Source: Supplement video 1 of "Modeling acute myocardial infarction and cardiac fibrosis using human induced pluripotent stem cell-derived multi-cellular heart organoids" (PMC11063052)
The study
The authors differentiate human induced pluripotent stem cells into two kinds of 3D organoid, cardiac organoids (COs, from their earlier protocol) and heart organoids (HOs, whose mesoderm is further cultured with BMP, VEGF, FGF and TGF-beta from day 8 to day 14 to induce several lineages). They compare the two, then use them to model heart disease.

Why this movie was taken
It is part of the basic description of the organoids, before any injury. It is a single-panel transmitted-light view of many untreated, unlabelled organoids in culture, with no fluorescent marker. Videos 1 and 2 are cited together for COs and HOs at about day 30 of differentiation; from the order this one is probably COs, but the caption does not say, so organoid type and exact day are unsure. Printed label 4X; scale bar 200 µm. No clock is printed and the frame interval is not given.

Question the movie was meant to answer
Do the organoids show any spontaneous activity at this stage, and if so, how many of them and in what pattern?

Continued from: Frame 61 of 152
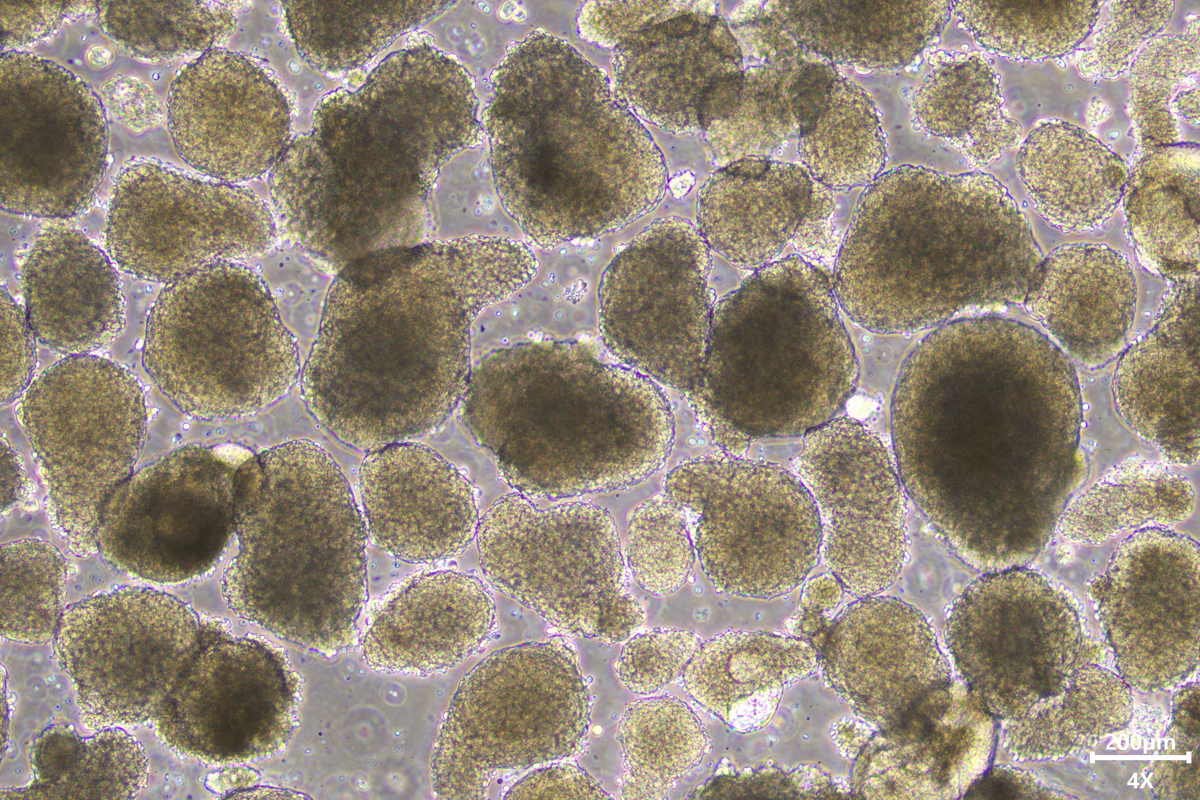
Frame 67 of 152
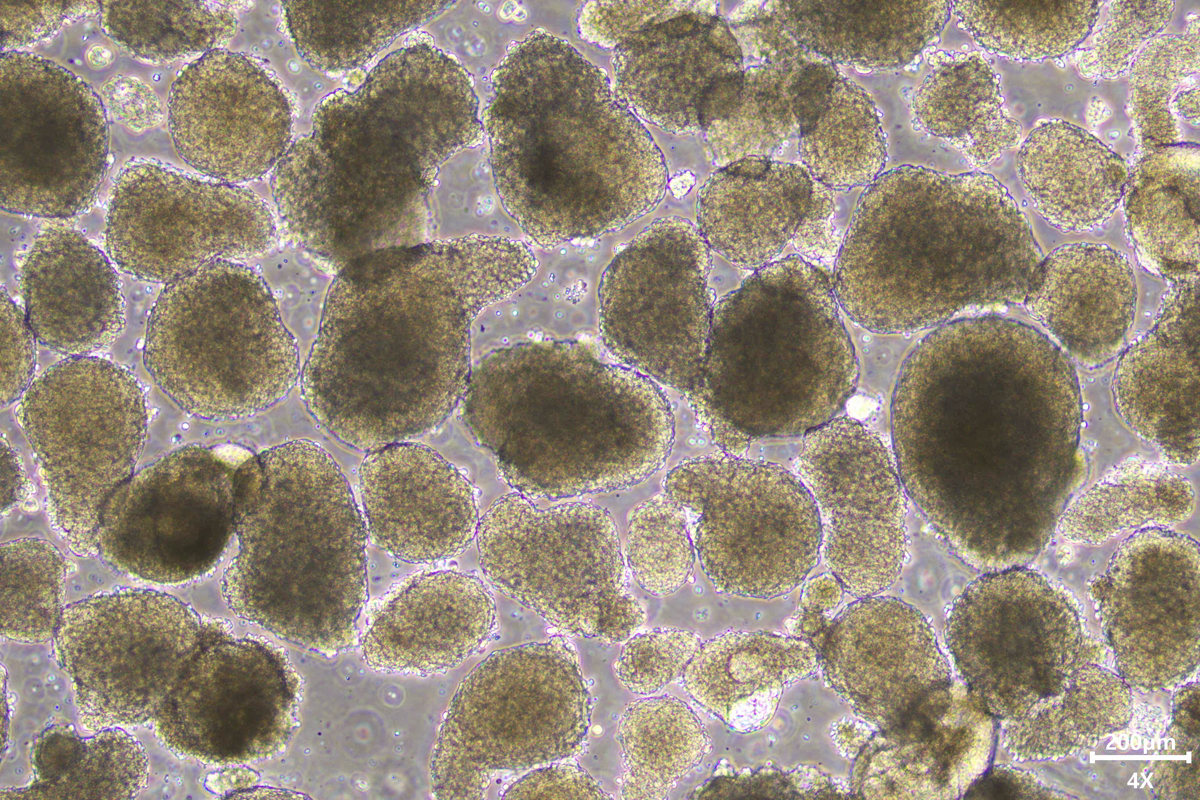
The bilobed organoid relaxes, half recovered by frame 64, and the round organoid beside it eases back with it. The pale flank drawing inward is therefore the return stroke of a real beat, and the neighbour's movement is best read as a passive tug. The round organoid touching the comma-shaped one also lets go by about 66.

The overlapping pale-and-dense pair contracts for the third time at about frame 65. Its beats have begun near 7, 36 and 65, so its interval is steady at about 29 to 30 frames, and both members always move together. A single dominant pacemaker with good conduction through the overlap would explain this; partial fusion of the two is likely but not shown.

At about 66 the ovoid organoid bordering the widest gap in the dish starts its first visible beat, with the pair still contracted. The largest, dense and pear-shaped organoids stay at rest, so the cluster that was active earlier has a much longer cycle.

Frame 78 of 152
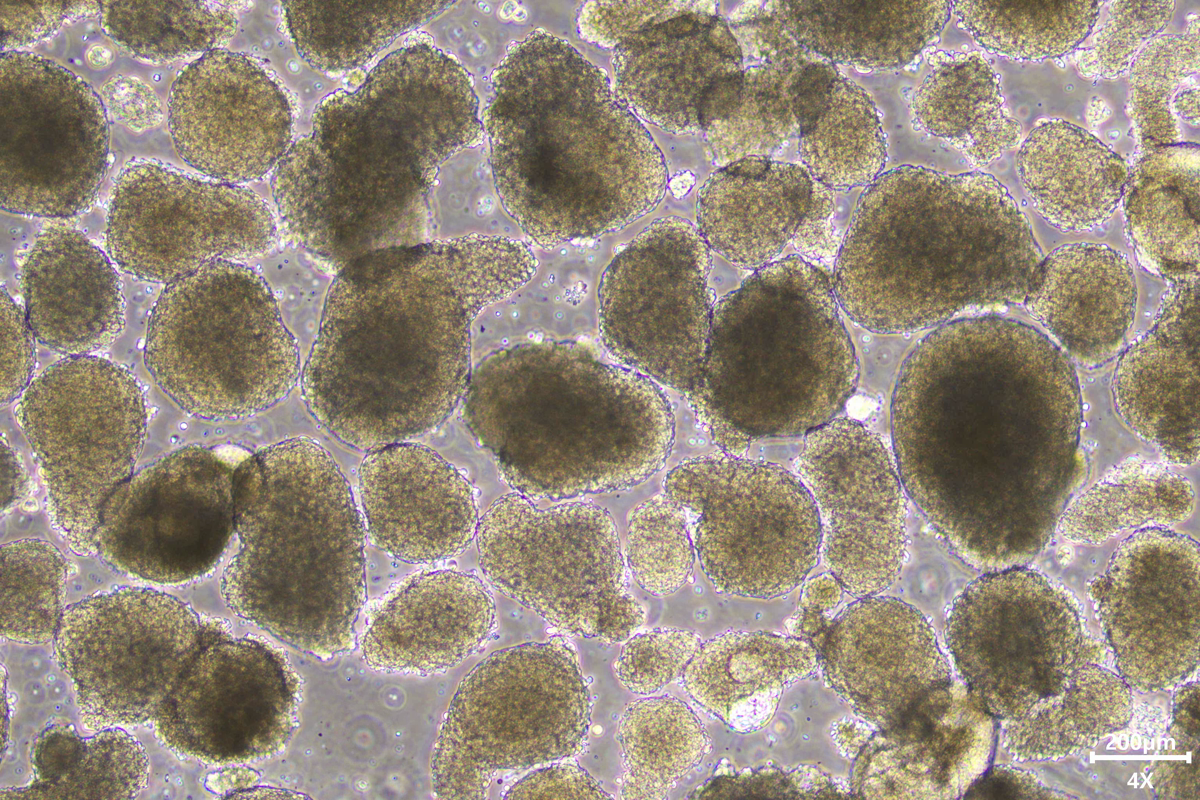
A new organoid joins: the tall one pressed against a dark, rounded neighbour contracts at frame 75, by about 4 µm at its peak near 78. It had been at rest for the whole movie before this, which shows that stillness over tens of frames can be a long diastole and not a lack of muscle. A small round organoid touching it shifts by less than 2 µm, as a passive contact would.

At the end the dense oval organoid beats again, some 74 frames after its first twitch. The half-moon organoid beside it moves by only about half a micrometre as this begins, so it is probably nudged by the oval and not contracting itself. The bean-shaped organoid shifts along its length from about 76 and starts back.

The pale-and-dense pair and the ovoid organoid by the widest gap finish relaxing early on. The largest, the pear-shaped and the dense organoids remain at rest.

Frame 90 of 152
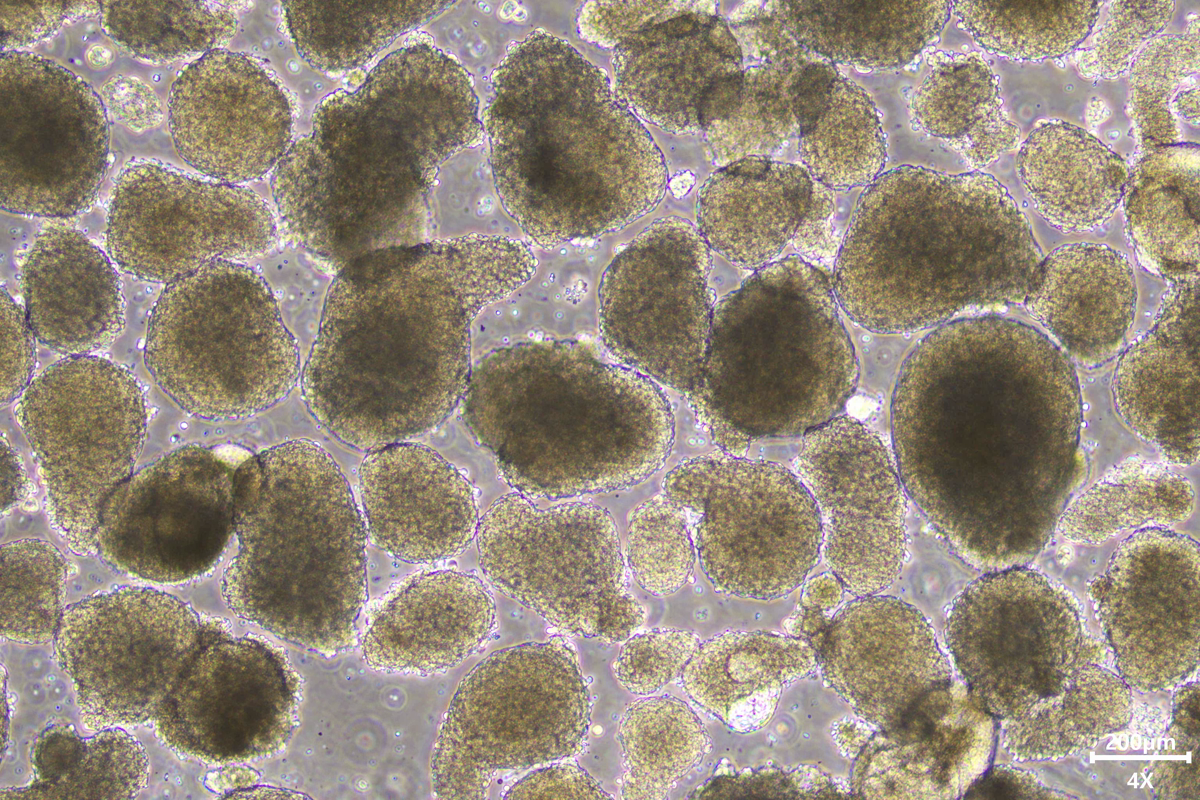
The round organoid at the largest one's narrow end beats again with its pale partner, from about frame 83 to 88, and the pale one is squeezed as before. This is their second shared beat, about 48 frames after the first, and again the largest organoid does not follow. The pair is thus coupled within itself but not to the larger muscle it touches.

The comma-shaped organoid leads once more at about 80 to 81. This time the round organoid beside it moves by only some 2 µm, less than half its earlier stroke, and hardly changes shape. It probably failed to fire and was merely pushed, as when an impulse dies at a weak junction or arrives before the tissue has recovered.

The tall organoid and the dense oval one relax early in the interval. The hooked organoid starts to contract at about 87 to 88, and at frame 90 the pale organoid with a cavity begins to move together with the rounded one next to it.

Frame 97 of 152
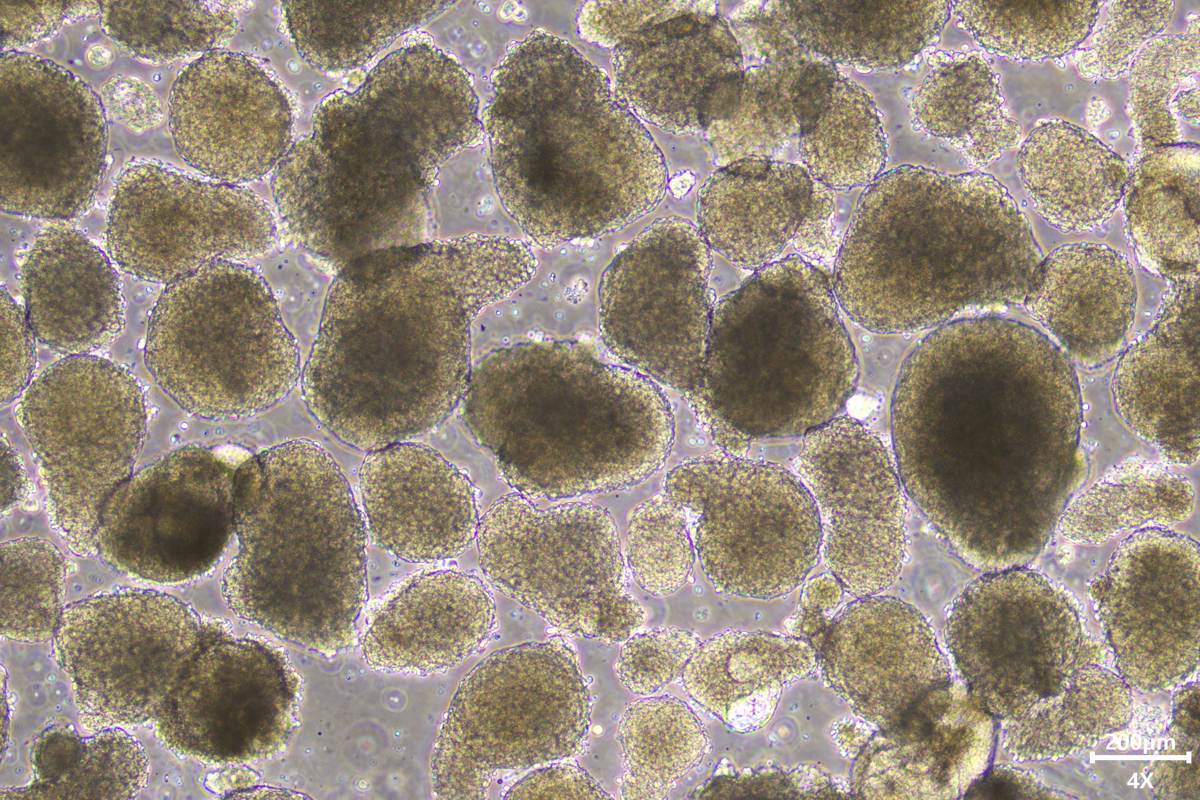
The dense and half-moon organoids beat together again at frame 91, about 80 frames after their first shared beat. They start in the same frame, the dense one relaxes first, and the bright body is again carried about 6 µm a frame late. The repeat makes settling untenable and shows that the two are coupled, electrically, mechanically or both.

The pale organoid with the cavity and the rounded one next to it are displaced by 4 to 5 µm in step, and a small pale neighbour is dragged along, all easing back by about 96. The rounded organoid deforms most, so it is probably the motor, with the hollow one pulled as a soft attachment. The hooked organoid is relaxing.

The dense organoid cut off by the field edge gives its third twitch from 92, about 38 frames after the second. The pale-and-dense pair contracts for the fourth time at 95, still on its interval of about 30. Two stable but unequal rhythms therefore run side by side.

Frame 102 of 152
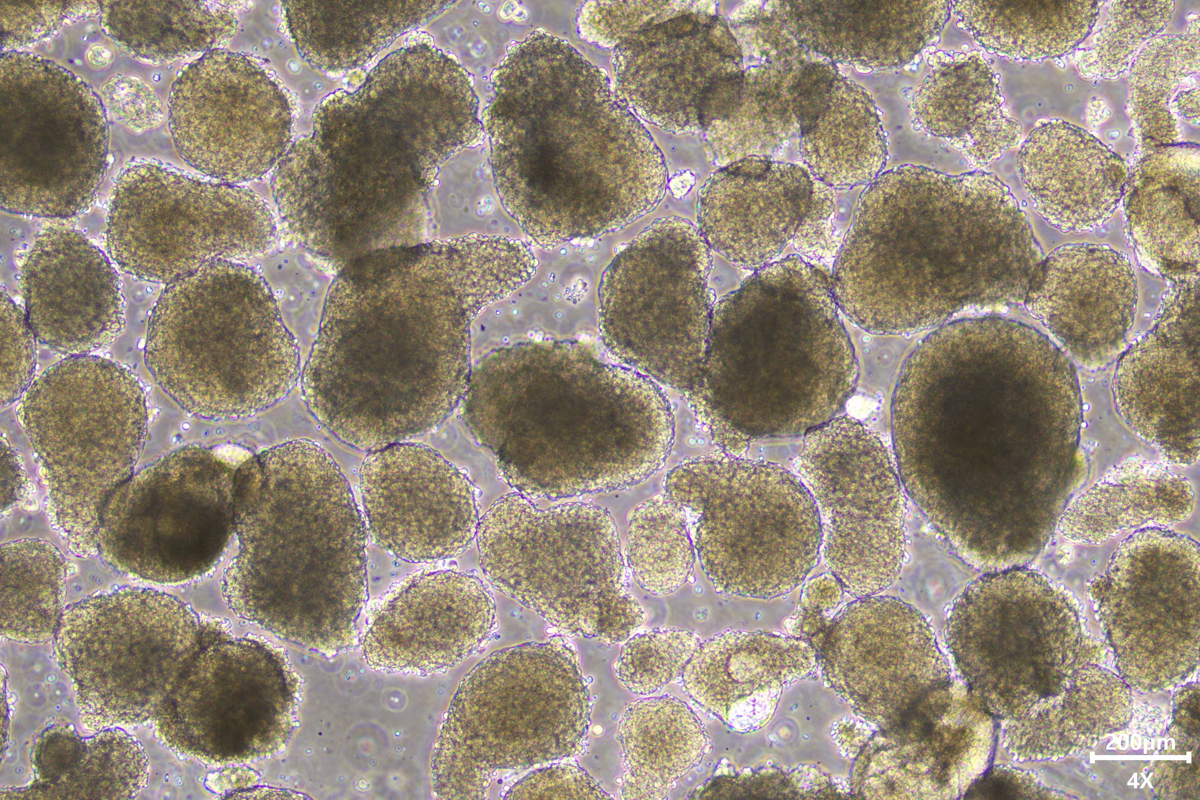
The pear-shaped organoid contracts at frame 100, its broad end bulging outward by about 2 µm, and the small round organoid at its tip joins a frame later by about 3 µm. The shift of its broad end and the rearranged grain are thus the rising phase of a beat, not relaxation. The largest organoid beside it moves by less than 1 µm, although it beat together with the pear earlier. The coupling between these two is therefore intermittent, or their earlier coincidence was partly a push.

The small round organoid had also beaten alone, so the pear and it can fire separately but now do so almost together. One may have triggered the other through their narrow contact.

The dense organoid at the field edge and the pale-and-dense pair relax. A tapering organoid touching the dark, rounded one contracts from about 97 and is still active at the end. The dense and half-moon organoids are at rest again.

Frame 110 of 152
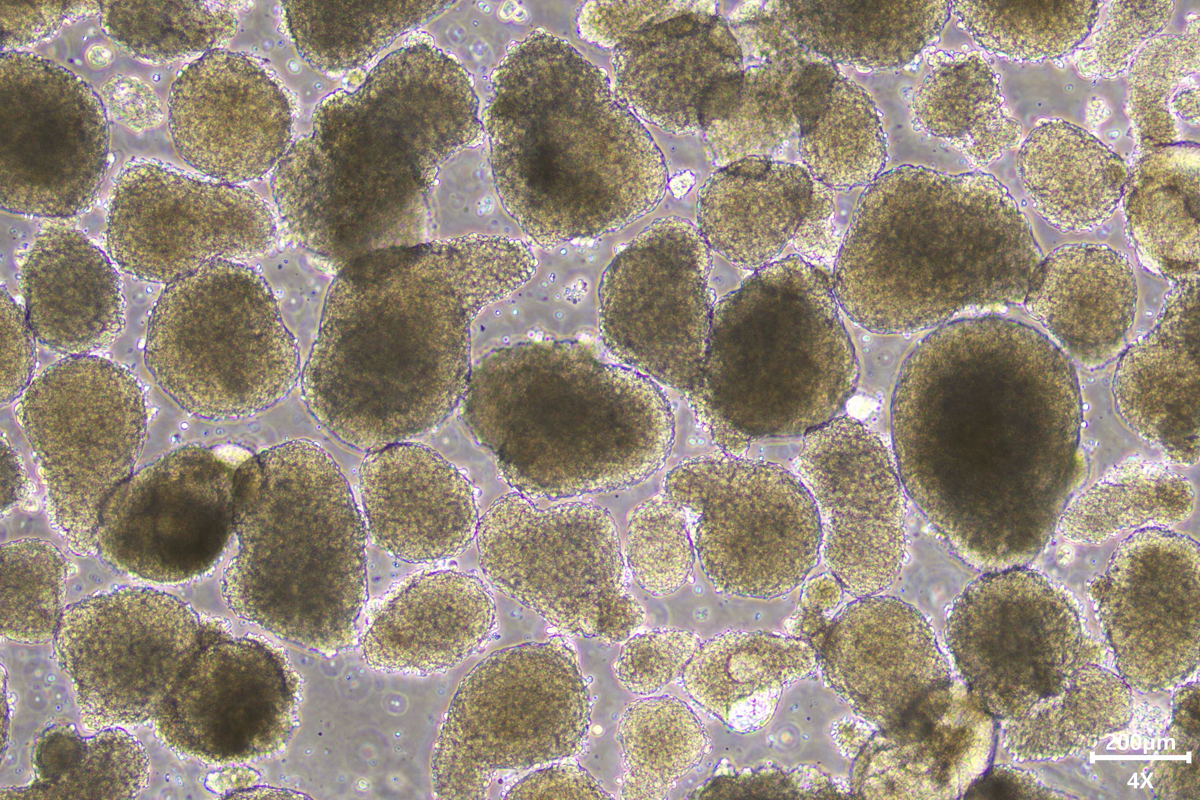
The pear-shaped organoid relaxes by about frame 106, but the small round one at its tip holds its contraction until nearly 111. They started within a frame of each other, so the difference lies in how long each stays contracted. A longer action potential or slower calcium uptake in the smaller organoid would do this; the unlabelled tissue cannot say which.

The largest organoid stays at rest, so neither neighbour's beat reaches it. The tapering organoid touching the dark, rounded one also lets go at about 106.

At frame 107 the organoid cut off by the field edge beyond the small round one twitches for the second time, by nearly 5 µm, 70 frames after its first. The size and shape of the two twitches match closely, as expected when the same muscle is recruited as one unit. Its beat begins while the small round organoid is still contracted, yet their onsets are several frames apart.

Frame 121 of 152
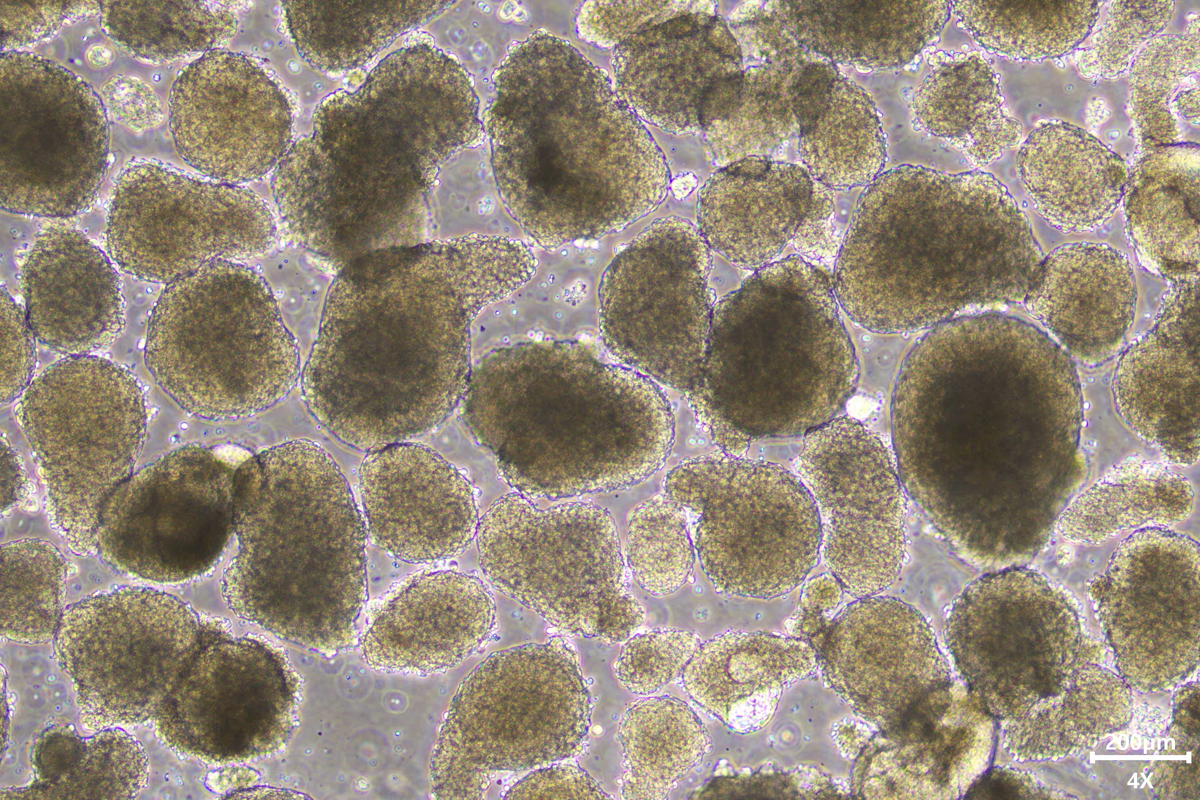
The largest organoid starts a new contraction at the end, its first since the beat near frame 26. In a single frame its broad top bulges outward by about 3 µm, and the pear-shaped and small round organoids above it shift at the same moment. Its interval, about 95 frames, is among the longest here, so most of its time is spent at rest.

Before that, the round organoid at its narrow end beats with its pale partner for the third time, from about 112 to 118 and some 29 frames after the second. The largest organoid again ignores it. These two are quick and irregular while the big one is slow, although they touch.

The spotted, lobed organoid twitches at 117, about 115 frames after its first beat and with the same size and direction. The ovoid organoid by the widest gap contracts from 115 and stays contracted to the end, longer than in its first beat. The edge organoid beyond the small round one relaxes early.

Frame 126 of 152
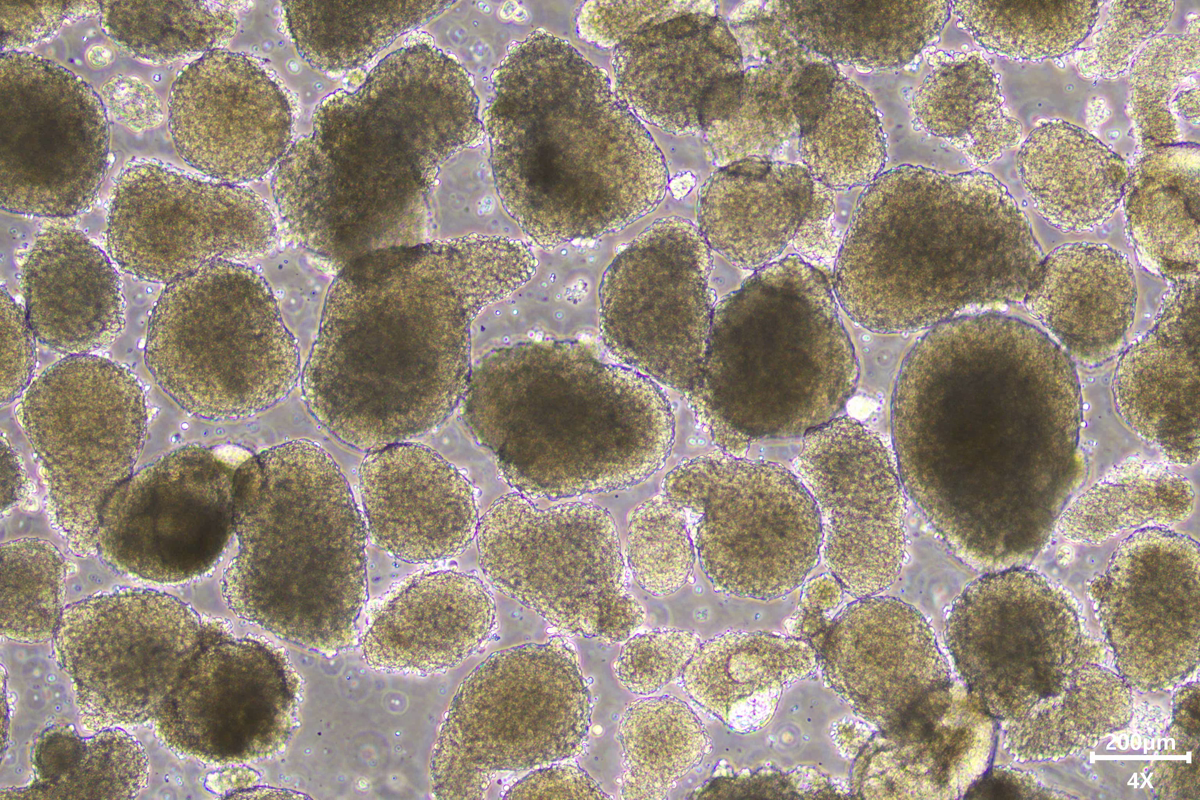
The largest organoid holds its contraction through most of this interval. Its tip swings sideways by about 4 to 5 µm one frame after the top moved, pushing the round organoid against it, and only near 126 does the tip start to give way. The sequence repeats its earlier beat in size, place and duration, so this is a second full contraction and not rocking. The largest organoid is generating the force, because its own shape changes while the round organoid is mainly carried.

The pear-shaped organoid shifts by about 2 µm but keeps its shape, unlike in its own beats. It is probably only pushed this time, which makes mechanical contact sufficient to explain some coincident movements.

The spotted organoid relaxes by about 123. At 125 to 126 the tapering organoid and the pale-and-dense pair begin again, the pair for the fifth time and still close to 30 frames after its last onset. Activity is therefore renewed in widely separated parts of the dish, from independent starts.

